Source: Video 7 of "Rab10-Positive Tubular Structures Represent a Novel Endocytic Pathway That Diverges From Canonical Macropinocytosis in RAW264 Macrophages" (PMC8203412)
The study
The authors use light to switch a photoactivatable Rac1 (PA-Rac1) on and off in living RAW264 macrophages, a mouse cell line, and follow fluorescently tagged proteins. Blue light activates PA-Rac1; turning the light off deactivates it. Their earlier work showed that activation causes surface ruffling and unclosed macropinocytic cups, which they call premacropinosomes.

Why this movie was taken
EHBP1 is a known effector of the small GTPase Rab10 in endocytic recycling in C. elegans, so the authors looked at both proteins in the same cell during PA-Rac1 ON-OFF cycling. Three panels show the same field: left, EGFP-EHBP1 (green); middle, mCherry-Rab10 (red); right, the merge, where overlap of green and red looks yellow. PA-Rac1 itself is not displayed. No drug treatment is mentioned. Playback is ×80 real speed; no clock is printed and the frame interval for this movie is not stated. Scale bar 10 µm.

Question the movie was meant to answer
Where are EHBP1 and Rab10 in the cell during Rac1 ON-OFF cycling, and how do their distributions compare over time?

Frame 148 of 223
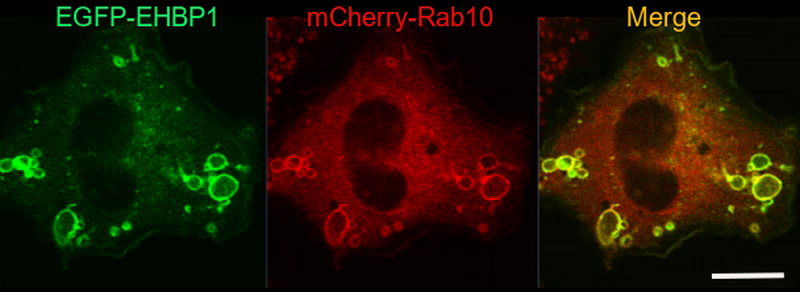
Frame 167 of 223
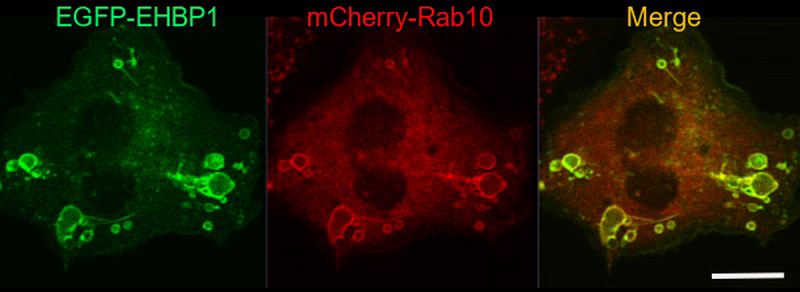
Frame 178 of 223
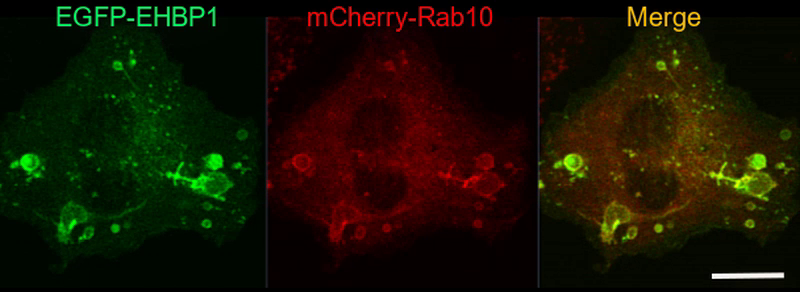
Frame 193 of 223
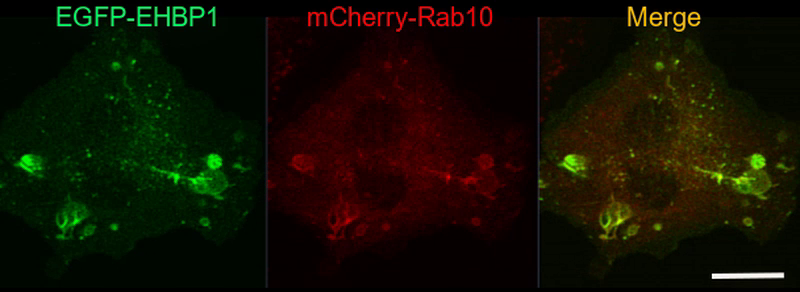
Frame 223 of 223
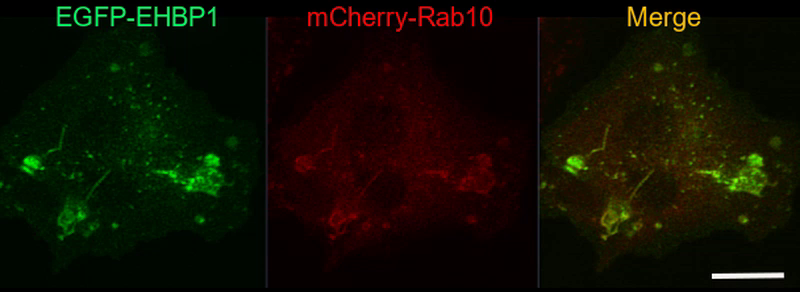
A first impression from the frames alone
An EHBP1-rich patch grows on one side of a cup just before that cup breaks into strands. Seen: at frame 172 a small bright EHBP1 patch sits at one edge of the cup. It is larger at frame 178 and lobed at frame 184, and by frames 191-197 that side is a loop and finger-like strands. In the merge the patch has more EHBP1 relative to Rab10 than the rest of the wall. Inference: EHBP1 may concentrate locally where membrane folds or tubules start, possibly with actin or EHD proteins, rather than simply following Rab10 around the whole cup. Stacked folded membrane or EGFP saturation could give the same look.

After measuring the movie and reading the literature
Bright EHBP1 patch on collapsing cup includes Rab10
In one collapsing cell-surface cup a wall patch becomes bright for the protein EHBP1, but its partner Rab10 brightens there too, and the brief extra EHBP1 cannot be separated from folded membrane or background effects.

Untested first: this movie has no plain membrane marker, actin or EHD1 label and no bleed-through control, and EHBP1 appears in no other movie. Whether EHBP1 is recruited to a fold, or merely lies on more membrane there, cannot be decided.

When Rac1 is cycled on and off, macrophages make open cups, many of which collapse into Rab10-coated tubules. The first reader saw an EHBP1-rich patch grow on one cup wall before that side broke into strands.

In this single event (1 cup, 1 cell) the patch and break-up are real. Bright EHBP1 area rises from 3 to 52 pixels between frames 167 and 185 as the wall becomes lobed and then a loop with strands. Saturation is negligible. But the same wall was already bright from about frame 142, with 64 bright pixels at 152, so this is a regrowth.

The patch is not EHBP1 alone. Rab10 brightens at the same place and by 182-193 both are enriched about twofold over the wall. A clear relative EHBP1 excess, about 1.35-1.6, is confined to two acquired images, frames 170-177, and survives correction of a 0.4-pixel panel offset and a second method. Rab10 then rises. A short EHBP1 lead is possible, but n is one and the focal plane is changing.

Evidence against my own reading: the ratio is not uniform in this cell. The loop arm, the foot of a neighbouring small cup and the upper-right cup are EHBP1-rich. Some of this may be over-subtraction of red cytoplasm. In the other two clusters the brightest windows lack a comparable excess at 159-212.

One-sided brightening does not need tagged EHBP1. It appears at 2 of 2 zoomed sites with EGFP-Rab10 alone and in 1 of 2 zoomed cups with Rab8a and Rab10, the second not collapsing in view. These sites were picked by eye. Uneven collapse that gathers membrane bearing both proteins is therefore my preferred reading, at about 60%; stacking is inferred, not seen.

The source paper already reports EHBP1-Rab10 colocalisation, cup collapse into tubules, a Rab10 rise as a cup shrinks, and a proposed EHBP1/MICAL-L1 link to EHD1. It shows no patch or ratio. EHBP1 on Rab10 tubules and its binding to PI(4,5)P2 membrane and actin are known. What remains new is a two-image excess in one cup.

Verdict: real local brightening during a known collapse; an EHBP1-first step is neither shown nor excluded. Several cups imaged faster with a membrane dye would decide.

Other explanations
1. Local EHBP1 gathering ahead of Rab10: for, excess about 1.35-1.6 at 170-177, Rab10 rising from 178, and EHBP1-rich spots elsewhere including the loop arm; against, 1 cup, 2 images, the wall was already bright by about 142, and the brightest windows of the other two clusters show no comparable excess (left 0.89-1.24; right 0.89-1.21 at 159-212, though 1.45 and 1.26 at 144 and 152). About 15%.
2. Channel and background artefacts (0.4 px offset, possible lag between channels, video colour compression, subtraction of a red cytoplasm that thins at the cell edge): contribute to green rims and perhaps to the loop-arm and foot spots; correcting the offset did not remove the patch excess. About 20% as the whole cause of the excess.
3. Focal change alone: cups fill to discs while nuclei fade; contributes, but strands and tubules form in other movies. About 5% as sole cause.
4. EGFP saturation: rejected (0-6 px). Bleed-through could exaggerate the shared Rab10 brightening; not excluded, although Rab10 is low at other EHBP1-rich spots.

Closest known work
PMC8203412 (opened in passages) is nearest: same cell, EHBP1-Rab10 colocalisation, collapse into tubules, Rab10 rise before disappearance. Left as new: a one-sided patch and a two-image EHBP1 excess in one cup.
PMC8339009 (opened in passages): EHBP1 and MICAL-L1 colocalise with Rab10 tubules in epithelial cells, and knockdown of either reduces the number of infected cells with Rab10 tubules; no patch or ratio in the passages read.
PMC4894640 (opened in passages): C. elegans EHBP-1 binds PI(4,5)P2-rich endosomes through NT-C2 and actin through its CH domain, with RAB-10 stimulating the latter; makes Rab10-independent enrichment plausible, but on endosomes.
PMC7442826 (opened in passages): Rab8 frees the EHBP1 CH domain to bind actin, linked to tubulation; no cups in the passages read.

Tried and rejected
My first version said the other large cluster had no EHBP1-rich patches as it deforms. Re-testing showed that was too strong: its brightest windows lack an excess at 159-212, but other spots in it, chiefly the upper-right cup, are EHBP1-rich, so I narrowed the claim and lowered my confidence. Selecting by EHBP1 alone inflates the ratio; sum- and Rab10-selected patches and a 5x5-window method were added. Picking the highest-ratio window of a region is itself upward biased. Whole-cluster ratios in a check were noisy (up to 3.05 at frame 80, unstable background); they also rose to 1.34 in the left cluster and 1.44 in the upper-right cup late on, against a simple uniform ratio. Movie 2 wall index unusable because of saturation.

